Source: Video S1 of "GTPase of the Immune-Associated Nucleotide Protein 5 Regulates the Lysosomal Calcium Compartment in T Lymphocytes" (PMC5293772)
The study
T lymphocytes of rats with a recessive mutation in the Gimap5 gene die spontaneously. The authors ask where in the cell the GIMAP5 protein resides and whether it affects calcium handling, using HEK293T cells and T lymphocytes.

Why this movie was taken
To follow GIMAP5 in live cells together with a lysosomal marker. HEK293T cells stably express the shorter rat variant, GIMAP5v2, tagged with EGFP (green), and were transiently transfected with cherry-LAMP1 (red), a lysosomal membrane protein. Yellow is overlap of the two colours. The caption appears to say that, of the cells in view, only the one on the left received cherry-LAMP1. Single merged panel, epifluorescence, 100×. The printed clock runs from 0 to 548 s (the caption says 538 s); 56 frames, so about 10 s apart. The printed scale bar reads 500 µm, which is implausible for cells at this magnification, so do not rely on it for sizes. No drug or stimulus is mentioned.

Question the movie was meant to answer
How is GIMAP5v2 distributed in live cells relative to LAMP1, and what do the labelled structures do over time?

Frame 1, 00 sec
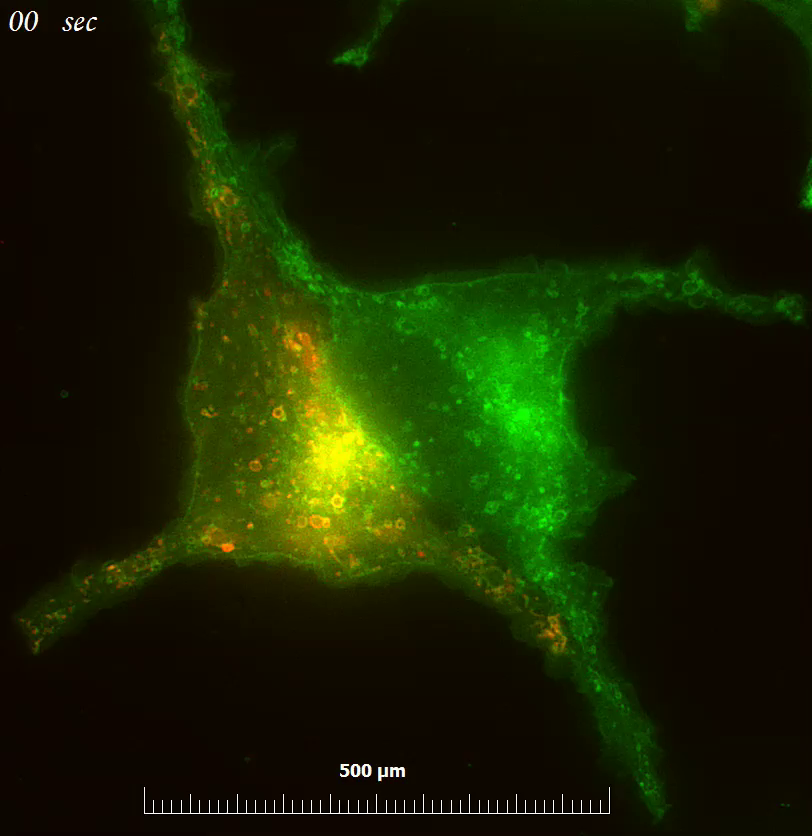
GIMAP5 is a GTPase of the immune-associated family, anchored to membranes by its C-terminal tail, and its loss kills rat T cells. These HEK293T cells serve as a host for the EGFP-tagged v2 variant. LAMP1 is a heavily glycosylated protein in the limiting membrane of late endosomes and lysosomes. In other cells, dynein gathers these organelles near the microtubule-organizing centre, kinesins carry them outward, and they exchange material by fusion and fission. The movie asks whether GIMAP5v2 resides on these organelles and travels with them.

At the start, GIMAP5v2 is on vesicles throughout both main cells. Many appear as rings with dim centres, placing the protein in the limiting membrane rather than the lumen. In the left cell, cherry-LAMP1 shares many rings, identifying them as late endosomes or lysosomes. The ratio varies and some compartments are mostly LAMP1, but the two markers were exposed seconds apart, so moving vesicles look less shared than they are. The right cell, apparently without cherry-LAMP1, has similar rings, so LAMP1 overexpression is not needed to form them; GIMAP5v2 overexpression might still enlarge them. Vesicles crowd into a dense cluster, probably juxtanuclear, where out-of-focus light exaggerates overlap, and also populate the long processes. Faint GIMAP5v2 along cell edges suggests some at the plasma membrane. Both cells remain spread and look intact.

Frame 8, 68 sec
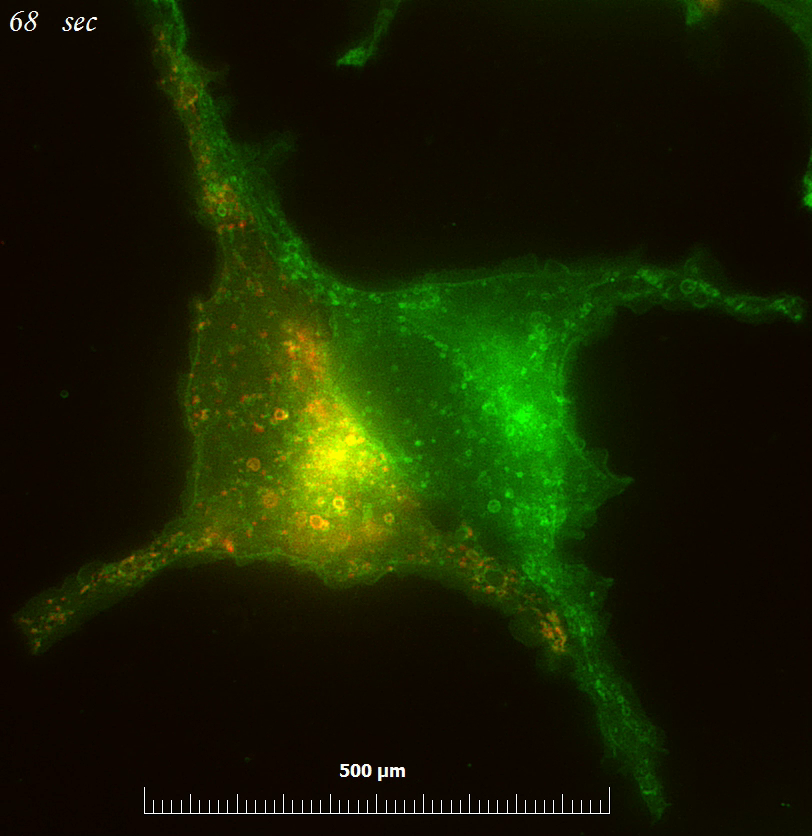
The late endosomes and lysosomes show two kinds of behaviour. In the left cell, several large rings carrying both GIMAP5v2 and LAMP1 stay almost in place for the whole minute, while smaller vesicles around them and in the processes rearrange from one time point to the next. Size alone need not decide which ones travel: in another cell type, doubling lysosome diameter slowed diffusion but left motor-driven runs unaffected (PMC3908945). The resting rings may therefore be tethered, crowded or simply between runs. At the base of the lower left process, a bright, compact LAMP1-rich body turns and bends without leaving its place. At 10 s sampling, individual small vesicles cannot be followed reliably, so neither fusion nor fission can be claimed.

The large rings keep both proteins, so GIMAP5v2 is a lasting component of these membranes, although its molecules could still be exchanging. Below the main cluster, a large ring and a smaller one lie against each other throughout. A compact LAMP1-rich group above the main cluster loosens, perhaps by dispersal or a slight focus change. Vesicles also shift in the cell without evident cherry-LAMP1, so their motion does not depend on that marker. The main clusters and cell shapes hold steady.

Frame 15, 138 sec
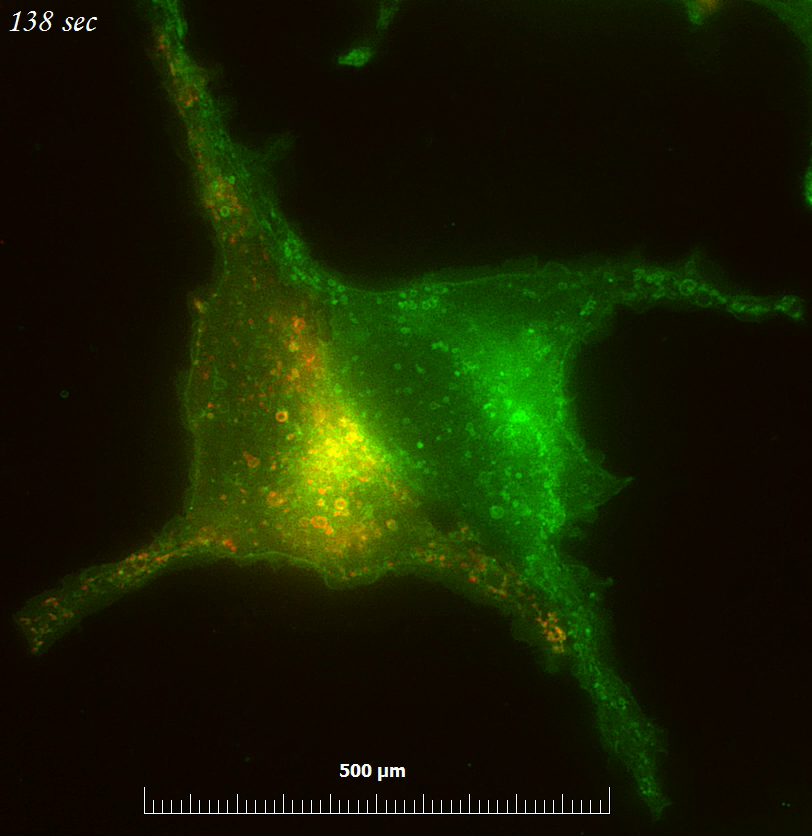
The lysosomal system is holding its overall layout while its parts keep shifting. In the left cell, most of the large rings marked at 68 s are still near their places and still carry both GIMAP5v2 and LAMP1, extending their shared membrane identity past two minutes. One ring to the left of the main cluster stays nearly round until 128 s, then at 138 s narrows into a drop with a LAMP1-bearing tail pointing away from the cluster. A motor pulling on one patch of membrane would draw out such a tail, which in other cells can be the start of a tubule; a vesicle arriving there could look alike. GIMAP5v2 still outlines a round ring, probably because it was exposed a few seconds before LAMP1. Nothing is seen to break off.

The LAMP1-rich group above the cluster persists, and one larger LAMP1-rich ring separates from its outer side by 128 to 138 s, which weakens the dispersal reading. A LAMP1-rich group far along the lower right process also stays put, so peripheral organelles can be held there too, perhaps by tethering or crowding. Smaller vesicles rearrange in both cells, without clear net inward or outward drift.

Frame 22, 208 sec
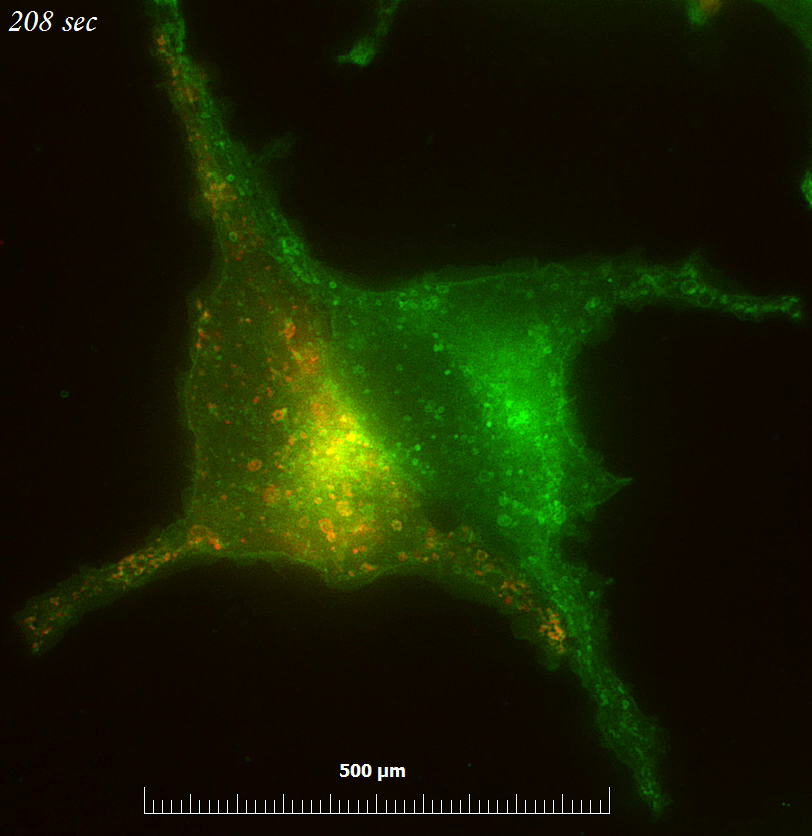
The large late endosomes and lysosomes are deformable but durable, and some of them tumble. The ring left of the main cluster shows a GIMAP5v2-bearing tail at 148 s and is round again by 158 s. In kidney fibroblasts, tubules drawn from endolysosomes often retract in the same way (PMC5026700). Above the cluster, a LAMP1-rich ring with some GIMAP5v2 slips slightly toward the cluster until about 188 s, lies crosswise at 198 s and is nearly upright again at 208 s, probably under pulls from several motors. A small GIMAP5v2-rich vesicle sits at its outer end at 198 to 208 s.

Below the cluster, a large ring and its smaller neighbour, both carrying GIMAP5v2 and LAMP1, remain in contact. The large ring lengthens and points toward the neighbour from about 158 s, and by 208 s it is drawn into a neck where they meet. This suggests tension across the contact, as if the pair were stuck together while being pulled apart, but no merging is resolved.

Small vesicles keep exchanging positions. In the cell without evident cherry-LAMP1, a large GIMAP5v2 ring also persists, although it shifts by about its own width near 170 s, so long-lived rings do not require the LAMP1 construct. Both main clusters and cell outlines hold, with no visible sign of cell damage.

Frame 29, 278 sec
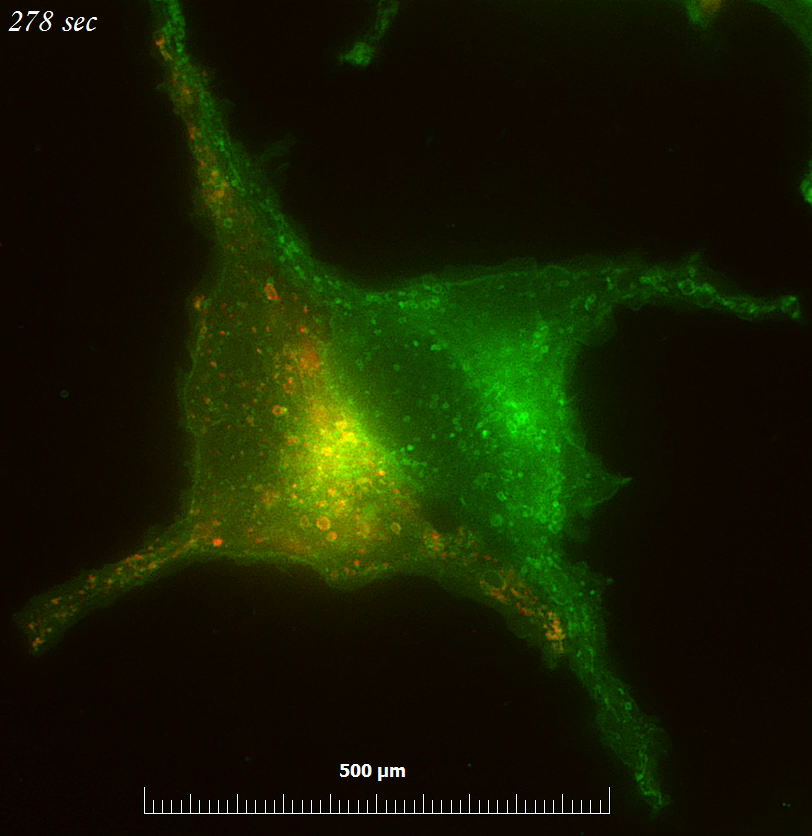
Large late endosomes and lysosomes are not simply anchored: some now move in bursts. Above the main cluster, the LAMP1-rich ring that also carries GIMAP5v2 creeps away from the cluster until about 228 s, hardly advances through 258 s, then jumps outward by roughly its own length by 268 s without lengthening. This stop-and-go outward motion probably reflects kinesin pulling against tethers or crowding. A small GIMAP5v2-rich, LAMP1-poor vesicle is seen at its leading end from about 228 s and is still there at 278 s, so two membranes of different composition travel together, probably docked.

The repeatedly deformed ring left of the cluster is drawn into a narrow rod by 218 to 248 s, slips toward the cluster by 258 s and is hard to separate from it afterward, perhaps through dynein-driven transport.

Below the cluster, the elongated ring comes away from its smaller neighbour by 218 s and at once rounds up, leaving a visible gap between them. Release of the contact, with loss of the tension that stretched it, fits best. The long contact therefore did not lead to lasting fusion here, although a brief opening between the two, or fission of a joined body, cannot be excluded. Other rings barely move, so transport is local and both cells keep their overall organelle layout.

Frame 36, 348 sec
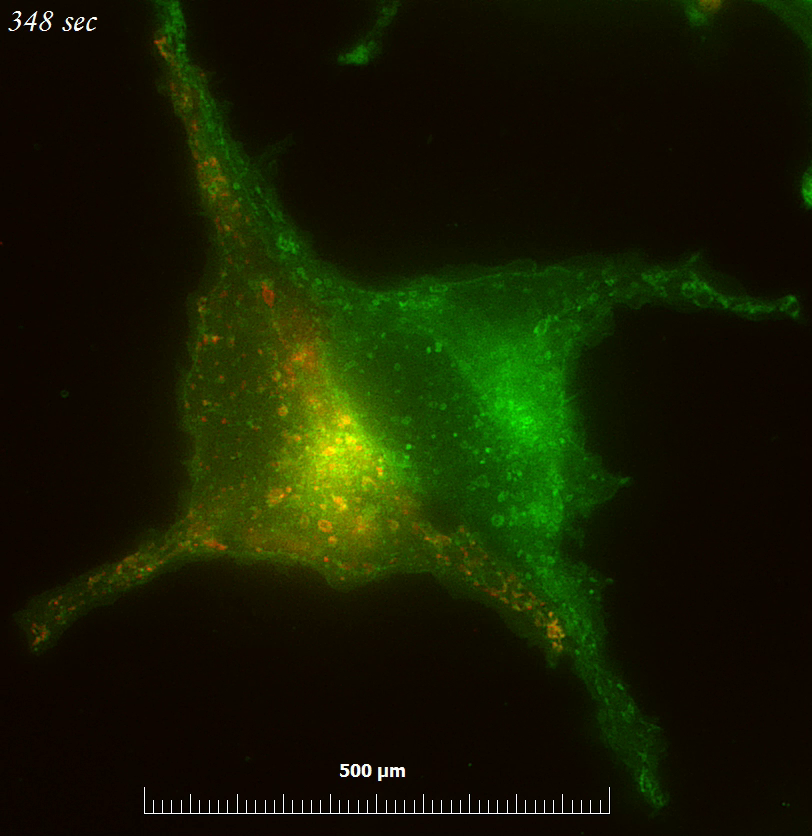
The large LAMP1-rich ring that had been moving outward advances only about half its length more and is now pivoting. It ends close to where it was at 278 s, but its long axis tilts by 288 s, lies almost across the cell by 328 to 338 s, and swings back by 348 s. Turning without net travel probably reflects motors pulling from different microtubules, or one attachment point acting as a hinge. It still carries some GIMAP5v2.

Below the cluster, the round ring becomes oval, while its smaller neighbour stays separate, so their earlier contact has not been renewed. Left of these rings, a rounded compartment or tight group bearing both proteins, present since the first frame, gains a short string of LAMP1-bearing vesicles on its cluster side at about 298 to 328 s and looks brighter by 338 s, through gathering or a small focus change. At the base of the lower left process, the compact LAMP1-rich body lengthens by 348 s, by stretching or because a separate vesicle has lined up beside it.

The large ring in the cell without evident cherry-LAMP1 persists, and both cells keep their shape and organelle layout.

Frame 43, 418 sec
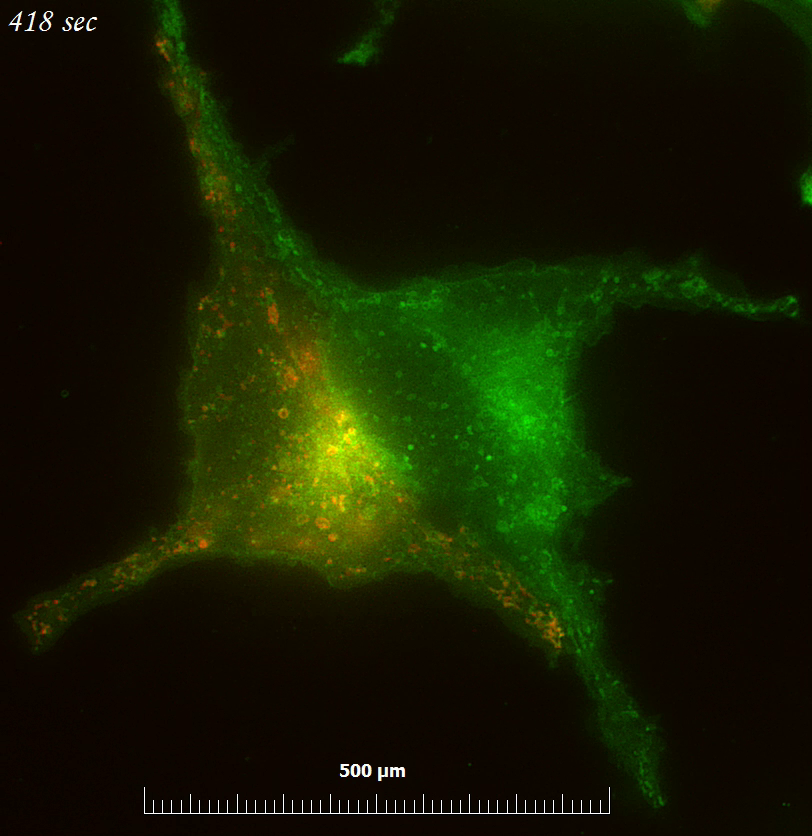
Transport of a large late endosome or lysosome now reverses. The LAMP1-rich ring that pivoted earlier shows a more open outline at 358 s, looks small and compact from about 368 to 398 s, probably because it turns end-on or leaves focus, then stretches toward the main cluster at 408 s. By 418 s its body lies about one ring length closer to the cluster than at 398 s, and a small LAMP1-bearing spot remains behind its outer end. Dynein pulling the body inward would explain the direction. The spot could be membrane left behind or a separate vesicle; fission is not resolved.

The compartment or group carrying both proteins left of the lower rings stays in place throughout, changing outline as small vesicles come and go around it, so it is a lasting feature rather than a passing gathering. At the base of the lower left process, the lengthened LAMP1-rich body becomes a compact body with a separate small spot beside it by about 368 s. This favours alignment of two vesicles over stretching of one, and the body itself persists to 418 s.

The lower ring and its smaller neighbour remain distinct, and a round ring beside the main cluster barely moves, both still carrying GIMAP5v2 and LAMP1. Overall organelle layout and cell shape hold past 400 s.

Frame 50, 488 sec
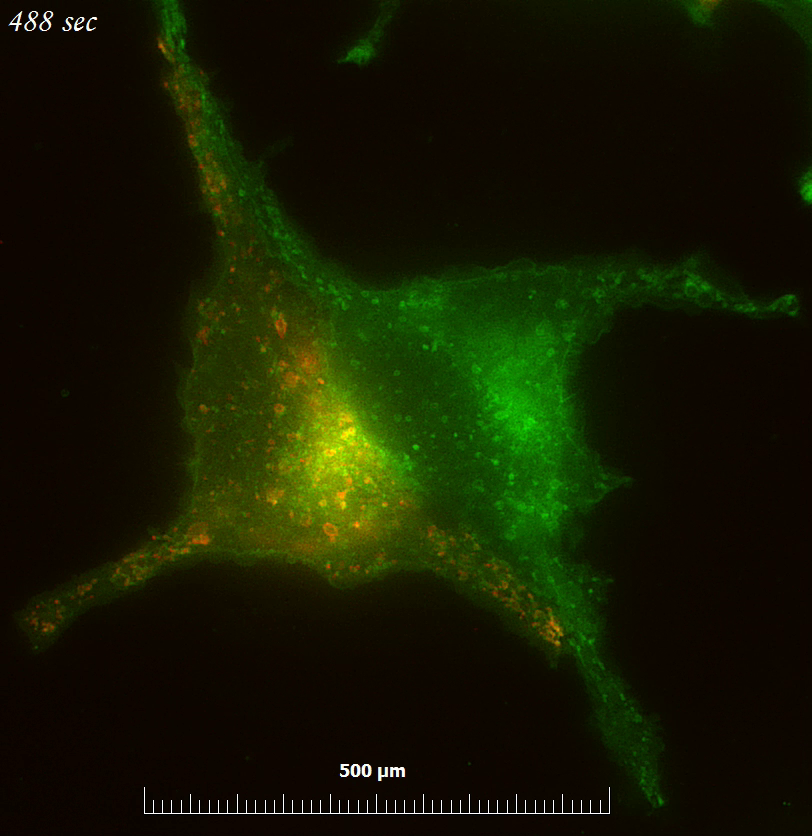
Two compartments that had been apart for about four minutes meet again. Below the cluster, the ring and its smaller neighbour stay separate through 458 s; by 468 s the ring has moved onto the neighbour, which then appears as a knob on its lower end through 488 s. The joined outline has about the area and the LAMP1 signal of the two added together, within about 10%, so the neighbour has not left. Docking, overlap in depth or early fusion all fit; the persisting knob favours contact over complete merging. These are probably the same partners that touched earlier and parted by 218 s, which would make their contacts reversible.

The LAMP1-rich ring above the main cluster continues its return toward the cluster. It shortens by about 438 s and reopens by 468 to 488 s as an angular ring, a shape that opposing motor forces could draw out. A small GIMAP5v2-rich vesicle or cap lies at its outer end from about 438 s, again placing membranes of different composition side by side.

To the left, the compartment or group carrying GIMAP5v2 and LAMP1 stays in place. The round ring beside the cluster also stays, still with a dim centre. Both cells otherwise keep their shape and organelle layout.

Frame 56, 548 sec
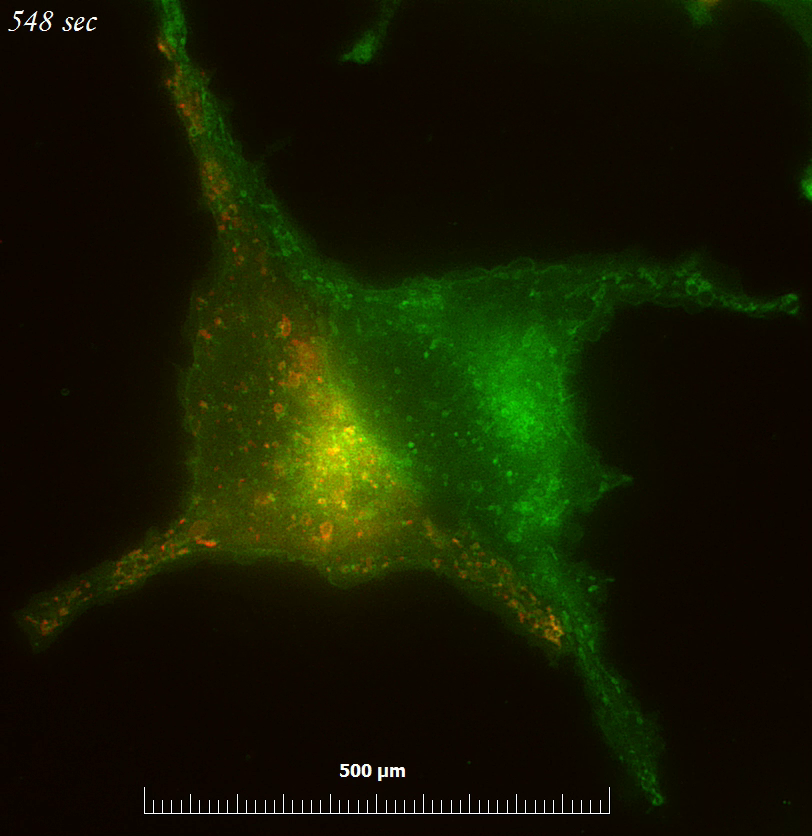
Late endosomes and lysosomes with different protein mixtures stay in contact while they are moved about. The LAMP1-rich ring above the cluster keeps sliding toward it until 528 s, then shifts outward by more than half its length and tilts by 538 s, and is upright again at 548 s. The small GIMAP5v2-rich vesicle remains at its outer end through these moves and lies against it at the end. This is probably docking, which in other cells can precede transient or complete fusion (PMC5026700). Their signals remain partly distinct, so mixing is not shown, and the time between the two exposures exaggerates the separation when the ring moves.

Below the cluster, the knob left by the ring's former neighbour narrows into a taper by 518 s, and by 538 to 548 s one upright, drop-shaped outline remains, brighter in LAMP1 at its lower end. Loss of the neck makes fusion more likely, but overlap in depth would look alike.

In the cell without evident cherry-LAMP1, a GIMAP5v2-lined compartment appears as a long, thin rod at 498 to 518 s, bends into a hook at 528 s and is shorter and irregular by 548 s, so strong stretching does not require the LAMP1 construct. The group to the left of the lower rings persists to the end.

Over nine minutes, GIMAP5v2 remains on LAMP1-bearing membranes as they move and deform, in cells that keep their shape. The movie supports late endosomal or lysosomal residence, but shows neither what GIMAP5v2 does there nor any effect on calcium.

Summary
Late endosomes and lysosomes are enclosed by a membrane containing LAMP1. In other cells, dynein and kinesin move them along microtubules, and they exchange material by fusion and fission. Here GIMAP5v2 lies on the rims of many such compartments, from 0 s to 548 s. They crowd into a dense, probably juxtanuclear cluster and fill the processes. Small vesicles rearrange between time points, while many large rings stay near their places. The exceptions are informative. One LAMP1-rich ring tumbled near 198 s, jumped outward by about its own length between 258 and 268 s, pivoted from 288 to 348 s, then travelled back; by 528 s it was nearer the cluster than before the jump, and it shifted outward again by 538 s. Opposing motors probably drive this. Below the cluster, a ring and a smaller neighbour touched from 0 s, were stretched from about 158 s, parted by 218 s and met again at 468 s. By 548 s they formed one drop-shaped outline with about their combined LAMP1 signal, or slightly more, so fusion is likely but unproven. Throughout, transport stayed local and both cells kept their shape and organelle layout.

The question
Partly answered. In the left cell, GIMAP5v2 shares ring-shaped membranes with LAMP1, best seen in separate rings away from the cluster at 0, 138 and 278 s. Overlap looks incomplete: ratios vary, some compartments are mostly LAMP1, and faint GIMAP5v2 follows the cell edges. Part of the mismatch is timing, because each GIMAP5v2 image matches the LAMP1 image from the previous time point slightly better than the one it is merged with, so moving vesicles look less shared than they are. Inside the cluster, out-of-focus light makes overlap unreliable. The organelles move, pause, turn and deform while retaining both proteins, but 10 s sampling leaves fusion and fission unresolved. In a companion movie, GIMAP5v2 without its membrane anchor is diffuse, which supports a membrane-bound location here. The right cell has similar GIMAP5v2 rings, but without evident LAMP1 their identity is inferred. The movie does not test the untagged protein, T cells or calcium.

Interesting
First, a small GIMAP5v2-rich, LAMP1-poor vesicle sits at the outer end of the LAMP1-rich ring from about 228 to 278 s, moving with it, and one is there again from about 438 s to the end. GIMAP5v2 may mark a partner compartment that docks repeatedly with lysosomes. I am confident of the pairing, not that it is the same vesicle; simultaneous two-colour imaging with early and late endosome markers would test it.

Second, large GIMAP5v2 rings occur in the cell without evident cherry-LAMP1, one persisting for more than six minutes, and a compartment there is drawn into a rod at 498 to 518 s. GIMAP5v2 overexpression might enlarge these organelles. I am confident of the rings, not the cause; measure sizes in parental cells, EGFP-only cells and cells with graded GIMAP5v2 expression, staining endogenous LAMP1.

Third, a LAMP1-rich group stays far along the left cell's lower right process from 0 to 548 s. It may be held by tethers, crowding or a contact with the neighbouring process. Retention of the group is clear, though individual vesicles may exchange; faster confocal tracking, photoactivation and microtubule disruption would separate these explanations.

